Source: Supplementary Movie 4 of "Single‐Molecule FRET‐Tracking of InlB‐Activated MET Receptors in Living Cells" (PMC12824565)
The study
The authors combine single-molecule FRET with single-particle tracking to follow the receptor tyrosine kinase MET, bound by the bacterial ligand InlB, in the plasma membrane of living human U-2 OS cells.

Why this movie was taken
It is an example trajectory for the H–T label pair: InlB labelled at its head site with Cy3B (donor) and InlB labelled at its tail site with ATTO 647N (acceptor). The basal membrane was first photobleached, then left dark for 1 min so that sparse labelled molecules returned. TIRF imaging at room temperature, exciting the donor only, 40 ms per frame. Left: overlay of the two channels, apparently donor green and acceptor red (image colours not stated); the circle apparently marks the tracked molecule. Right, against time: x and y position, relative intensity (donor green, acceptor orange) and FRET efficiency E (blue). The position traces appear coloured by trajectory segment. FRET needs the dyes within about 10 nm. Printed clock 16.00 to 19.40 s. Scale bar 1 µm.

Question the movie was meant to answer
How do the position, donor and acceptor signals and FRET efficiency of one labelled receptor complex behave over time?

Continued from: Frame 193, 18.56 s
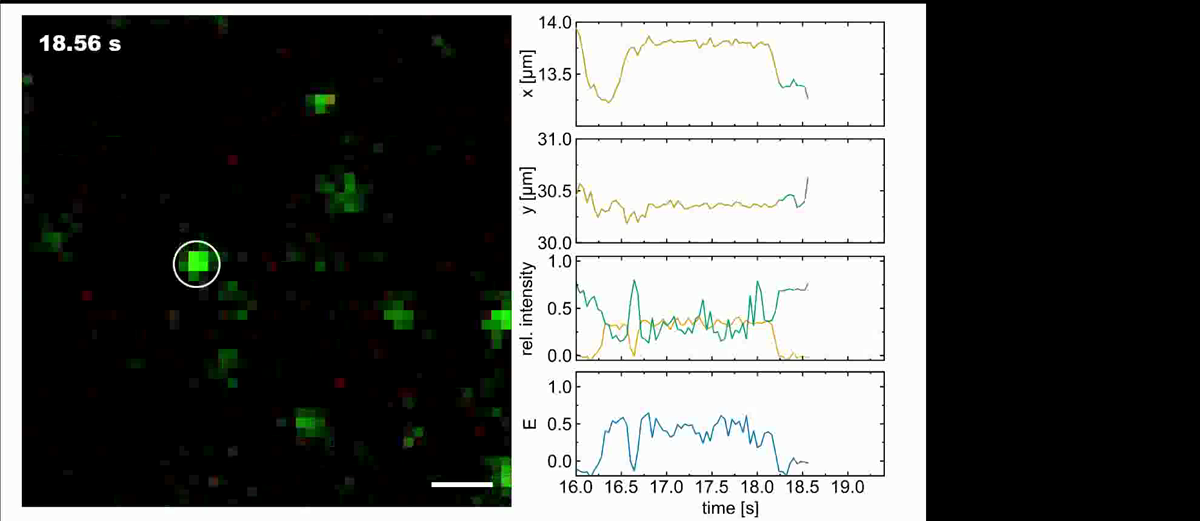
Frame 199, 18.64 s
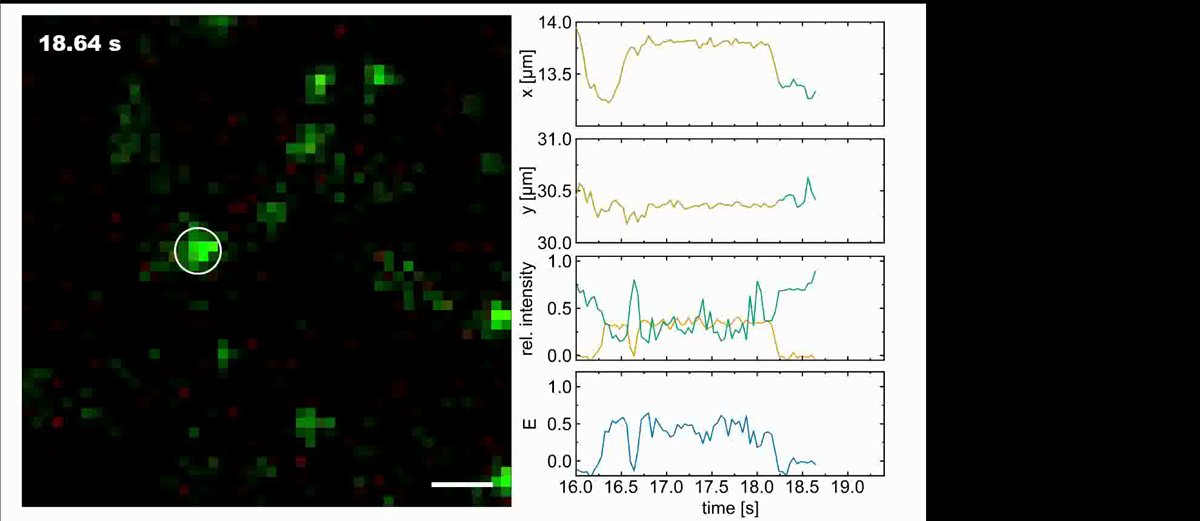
The InlB–MET complex still shows no energy transfer, and its latest step largely reverses. After peaking near 30.6 µm at 18.56 s, y falls to about 30.4 µm by 18.64 s, while x turns back by less than 0.1 µm. The complex therefore ends within about 0.1 µm of where it had paused. This is still more movement than during the long arrest, but its small net displacement suits either loose confinement over a few tenths of a micrometre or a random walk doubling back. It adds no support for a separated receptor diffusing freely.

Cy3B rises from about 0.75 to 0.9 while ATTO 647N stays near zero and E near 0, so the FRET loss now lasts about 0.4 s. With no acceptor emission left to lose, this rise is not further unpairing. Stray light is likely, because diffuse Cy3B signal flanks the complex at 18.64 s, although donor fluctuation is possible.

About 4 µm away, a smeared Cy3B-InlB signal at 18.60 s gives way to a compact spot, perhaps ligand slowing at the membrane; one frame cannot show binding.

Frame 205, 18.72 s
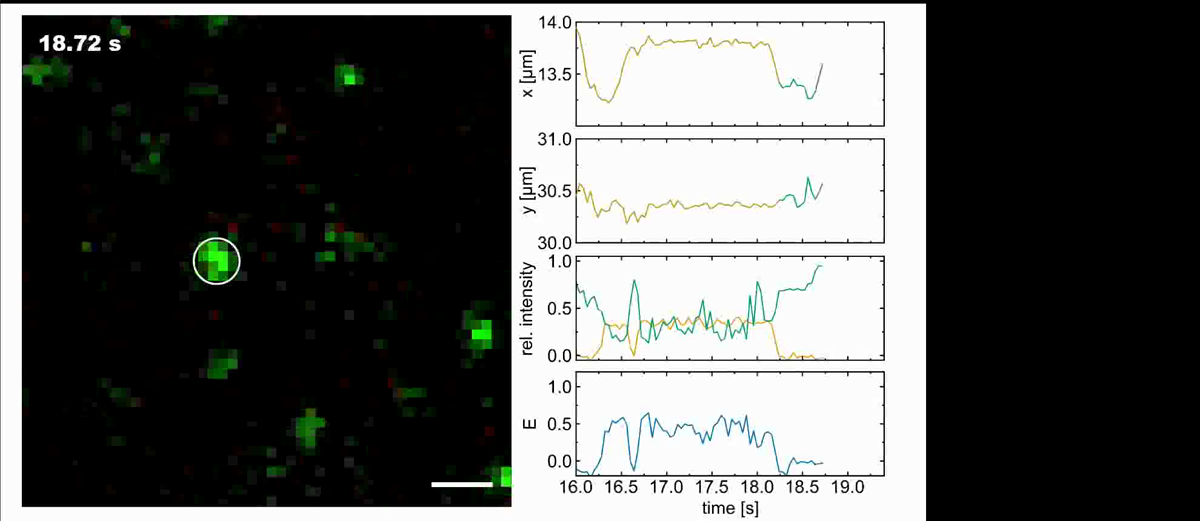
The InlB–MET complex moves off again, still without detectable energy transfer, so the loose confinement I considered at its pause site looks less likely. Between 18.64 and 18.72 s, x rises by about 0.25 µm and y by about 0.15 µm. It is now roughly 0.25 µm from where it paused, but still short of its former trap in x. A random walk fits too, and two steps in one direction do not establish directed motion or dimer separation.

ATTO 647N and E stay near zero, extending the FRET loss to almost 0.5 s. Cy3B stays near 0.95 although the diffuse signal around the complex has mostly gone by 18.72 s, which weakens my stray-light explanation. The fluorophore may have brightened, or the membrane may have moved closer to the coverslip, where TIRF excitation is stronger; an unresolved second Cy3B is also possible.

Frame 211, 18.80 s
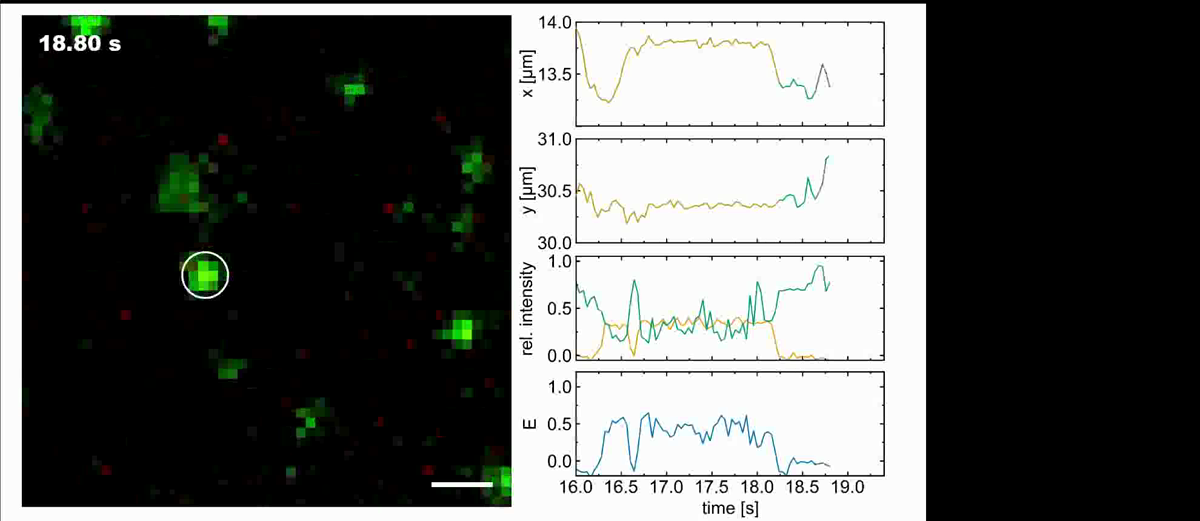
The InlB–MET complex keeps moving without detectable energy transfer and has now left the area where it paused after its escape. Its y position jumps about 0.25 µm by 18.76 s and then nearly levels off near 30.8 µm, while x turns back by about 0.2 µm over the interval. This leaves it roughly 0.4 µm from the pause site and 0.6 µm from its former trap. Large steps with a reversal in x fit a mobile receptor in a random walk better than directed transport, but an intact dimer with bleached ATTO 647N could move this way too.

Cy3B drops from about 0.95 to 0.7 and then partly recovers, while ATTO 647N stays near zero, so this is not renewed pairing. The earlier brightening was therefore transient, probably a donor or excitation fluctuation, although brief overlap with a second Cy3B remains possible. FRET has been absent for more than 0.5 s.

Broad Cy3B patches appear about 3 µm away at 18.76 s, and one lies about 1.5 µm away at 18.80 s. If it is the same ligand, it moves too fast to be MET-bound and is probably unbound InlB.

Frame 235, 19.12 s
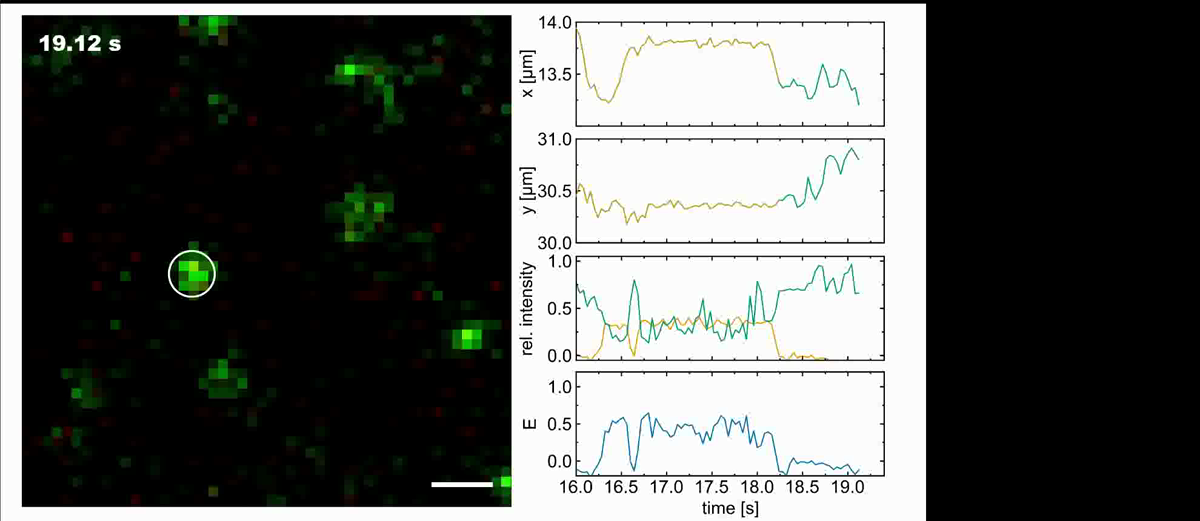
The InlB–MET complex stays mobile without detectable energy transfer, wandering instead of settling into a new trap. Its x position rises to about 13.55 µm near 18.92 s, then falls to 13.2 µm by 19.12 s, while y dips by about 0.2 µm and recovers. The net shift is only about 0.2 µm, but the complex now lies about 0.75 µm from its former trap. Its steps since losing FRET correspond to roughly 0.1 µm²/s, close to the 0.125 µm²/s reported for freely diffusing InlB-bound MET in HeLa cells [PMC5586345], so it behaves like a ligand still attached to receptor. These reversals suit a random walk, although loose confinement over a few tenths of a micrometre remains possible.

E stays slightly below zero, extending the FRET loss to nearly 0.9 s, so a brief ATTO 647N blink is increasingly unlikely. Partner departure, bleaching or a long dark state remain indistinguishable. Cy3B climbs to about 0.95 at 19.04 s, then drops below 0.7 without ATTO 647N recovering, so this is donor or excitation fluctuation rather than re-pairing.

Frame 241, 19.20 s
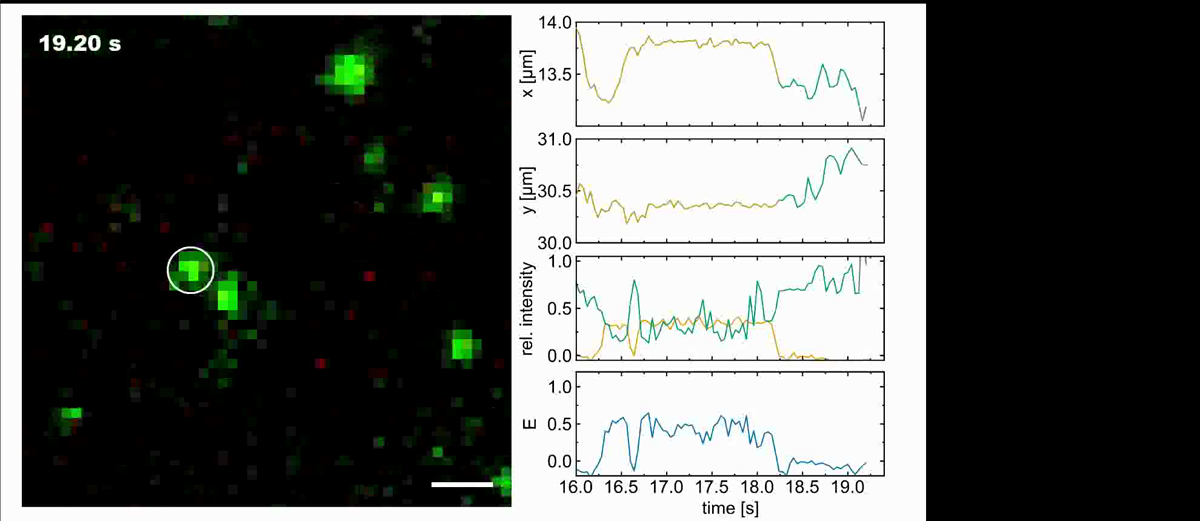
A second Cy3B-labelled InlB passes very close to the tracked InlB–MET complex, which shows how crowding can mimic a donor change. At 19.16 s Cy3B emission jumps beyond the plotted range and the spot becomes a bright, elongated signal. By 19.20 s two spots are separate, about 0.7 µm apart, with Cy3B in the tracked one still near 1. The extra signal lay on one side of the complex and the second spot emerges on the other, so a fast, probably unbound ligand crossing over is likely.

ATTO 647N stays near zero and E rises only from about −0.15 to near 0, so re-pairing with an acceptor is not seen. A Cy3B–Cy3B encounter would give no FRET signal, and overlapping spots need not mean dyes within 10 nm.

The x dip to about 13.05 µm and return to 13.2 µm may partly come from this overlap, so it is poor evidence for real diffusion, and a swap of molecules is now possible.

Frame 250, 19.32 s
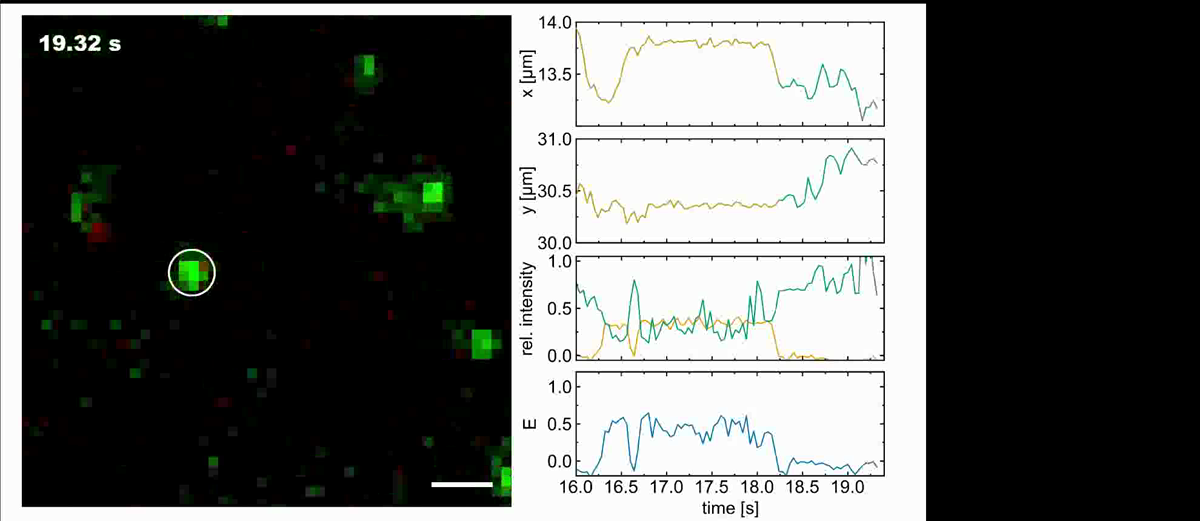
The InlB–MET complex settles back to the emission of roughly one Cy3B once its neighbour disappears, still without detectable energy transfer. Cy3B exceeds the plotted range at 19.24 s while the second ligand sits about 0.7 µm away. That ligand is gone by 19.28 s, and Cy3B falls to about 0.65 at 19.32 s, near its level after FRET was lost. This supports temporary extra donor light, though donor fluctuation may contribute.

The neighbour stayed compact and almost stationary from 19.20 to 19.24 s, so my picture of an unbound ligand simply crossing over now looks too simple. It may have touched the membrane or bound MET briefly, then left or bleached.

The tracked complex stays within about 0.1 µm in x and y, too briefly to show a new trap. ATTO 647N remains near zero and E slightly below zero, so FRET has been absent for about 1.1 s. A swap at the close pass is still possible.

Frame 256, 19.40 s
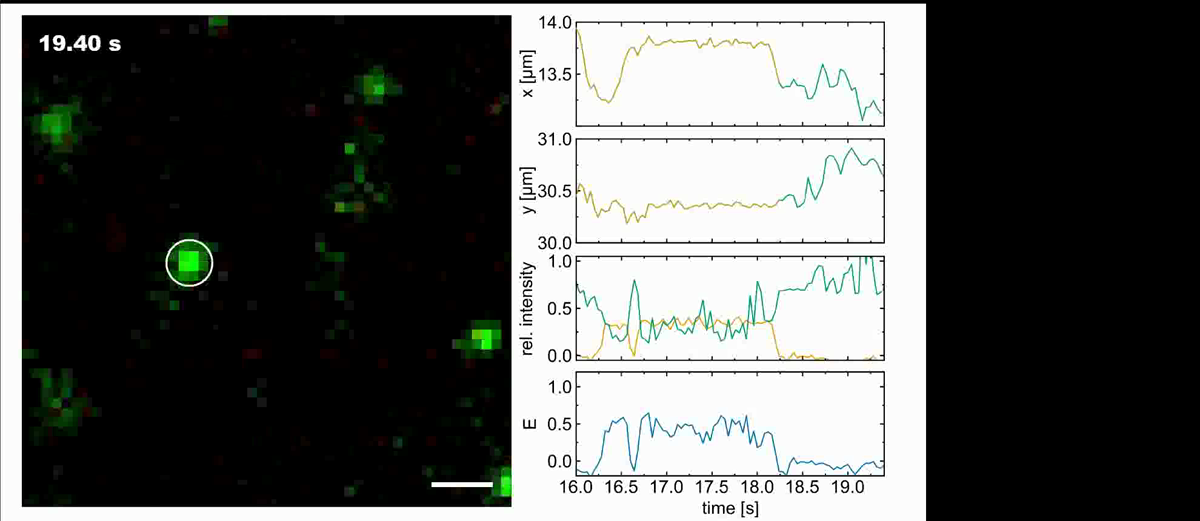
The InlB–MET complex ends the record mobile and without detectable energy transfer. From 19.32 to 19.40 s it shifts about 0.15 µm, mostly by y falling to roughly 30.65 µm, so its last slow stretch was only a pause. Cy3B holds near 0.65–0.7, about the sum of the two emissions while paired. This fits one surviving donor that no longer passes energy on, and supports extra donor light as the cause of the recent spikes. E stays near or just below zero, so FRET has been absent for nearly 1.2 s, but partner departure and ATTO 647N bleaching remain indistinguishable.

About 4 µm away, a Cy3B-InlB spot that had held within about 0.15 µm from 19.20 to 19.32 s is gone from its place at 19.36 s, and diffuse Cy3B signal lies about 1.6 µm away. This fits a ligand attached briefly and then released to move too fast for a membrane receptor, although bleaching of one ligand and passage of another would look the same.

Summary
InlB binds MET from outside the cell and, in earlier structural work, links two receptors into a 2:2 signalling complex. With only Cy3B excited, ATTO 647N emission reports a labelled partner within about 10 nm. The tracked complex first moves quickly without detectable FRET. Between 16.2 and 16.4 s Cy3B falls, ATTO 647N rises and E reaches about 0.5, close to the 0.55 ± 0.09 reported for this label pair in dimers on living U-2 OS cells [PMC11531568]. The complex still travels about 0.5 µm from 16.4 to 16.64 s. A 0.1 s loss of FRET near 16.64 s is probably acceptor blinking. From about 16.8 s the complex stays within roughly 0.1 µm for 1.3 s, with E usually between 0.25 and 0.6 and averaging about 0.43. Several dips without acceptor loss probably reflect extra Cy3B light. At 18.16 s it starts to move with ATTO 647N still bright; by 18.24 s ATTO 647N has vanished and Cy3B has recovered, and the complex moves about 0.4 µm. It then wanders with pauses at roughly 0.1 µm²/s, without FRET, until 19.40 s. Partner departure or acceptor bleaching could explain this ending.

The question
Partly answered. Frames at 16.00, 17.64, 18.28 and 19.40 s clearly show the sequence: mobile without FRET, nearly fixed with FRET, escape as FRET ends, and mobile again with donor only. The opposite donor and acceptor changes at 16.2–16.4 s and 18.16–18.24 s support genuine switches in energy transfer, and slow motion largely accompanies FRET. However, the complex also moves with FRET before 16.64 s, so pairing alone did not arrest it. In the study's other clip of this label pair, the complex keeps diffusing throughout FRET and is no faster after losing it. The movie does not show whether the switches are association and dissociation or acceptor photophysics, and a molecule swap at 19.16–19.20 s is possible. One trajectory cannot establish typical behaviour.

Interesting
1. Arrest begins about half a second after FRET appears and ends just before its loss. Paired MET may be recruited to adaptors, a coated pit or the actin mesh; because movement resumes while ATTO 647N still shines, separation probably did not cause the release. In HeLa cells 23% of InlB-bound MET was immobile, and actin drugs raised its mobility [PMC5586345]. In the two tail–tail clips mobility also rises after FRET loss, but not in the other head–tail clip. Compare many trajectories with labelled clathrin or actin, a kinase inhibitor or actin drugs, and directly excite ATTO 647N in alternate frames to follow both partners.

2. FRET disappears for only 0.1 s and returns. Acceptor blinking is fairly likely; a tethered dimer rearranging is less so. Alternating excitation would show whether ATTO 647N was dark, and different dyes would test whether the dropout persists.

3. Other Cy3B-InlB spots appear for a few frames, some moving too fast for bound receptor. In the group's earlier protocol labelled ligand was added to the cells shortly before imaging [PMC11531568], so free InlB may be present. They may be failed binding attempts or weak attachment to other surface molecules. Confidence is low, because bleaching also ends spots. Measure dwell times in MET-knockout cells, with a non-binding InlB mutant and at different laser powers.

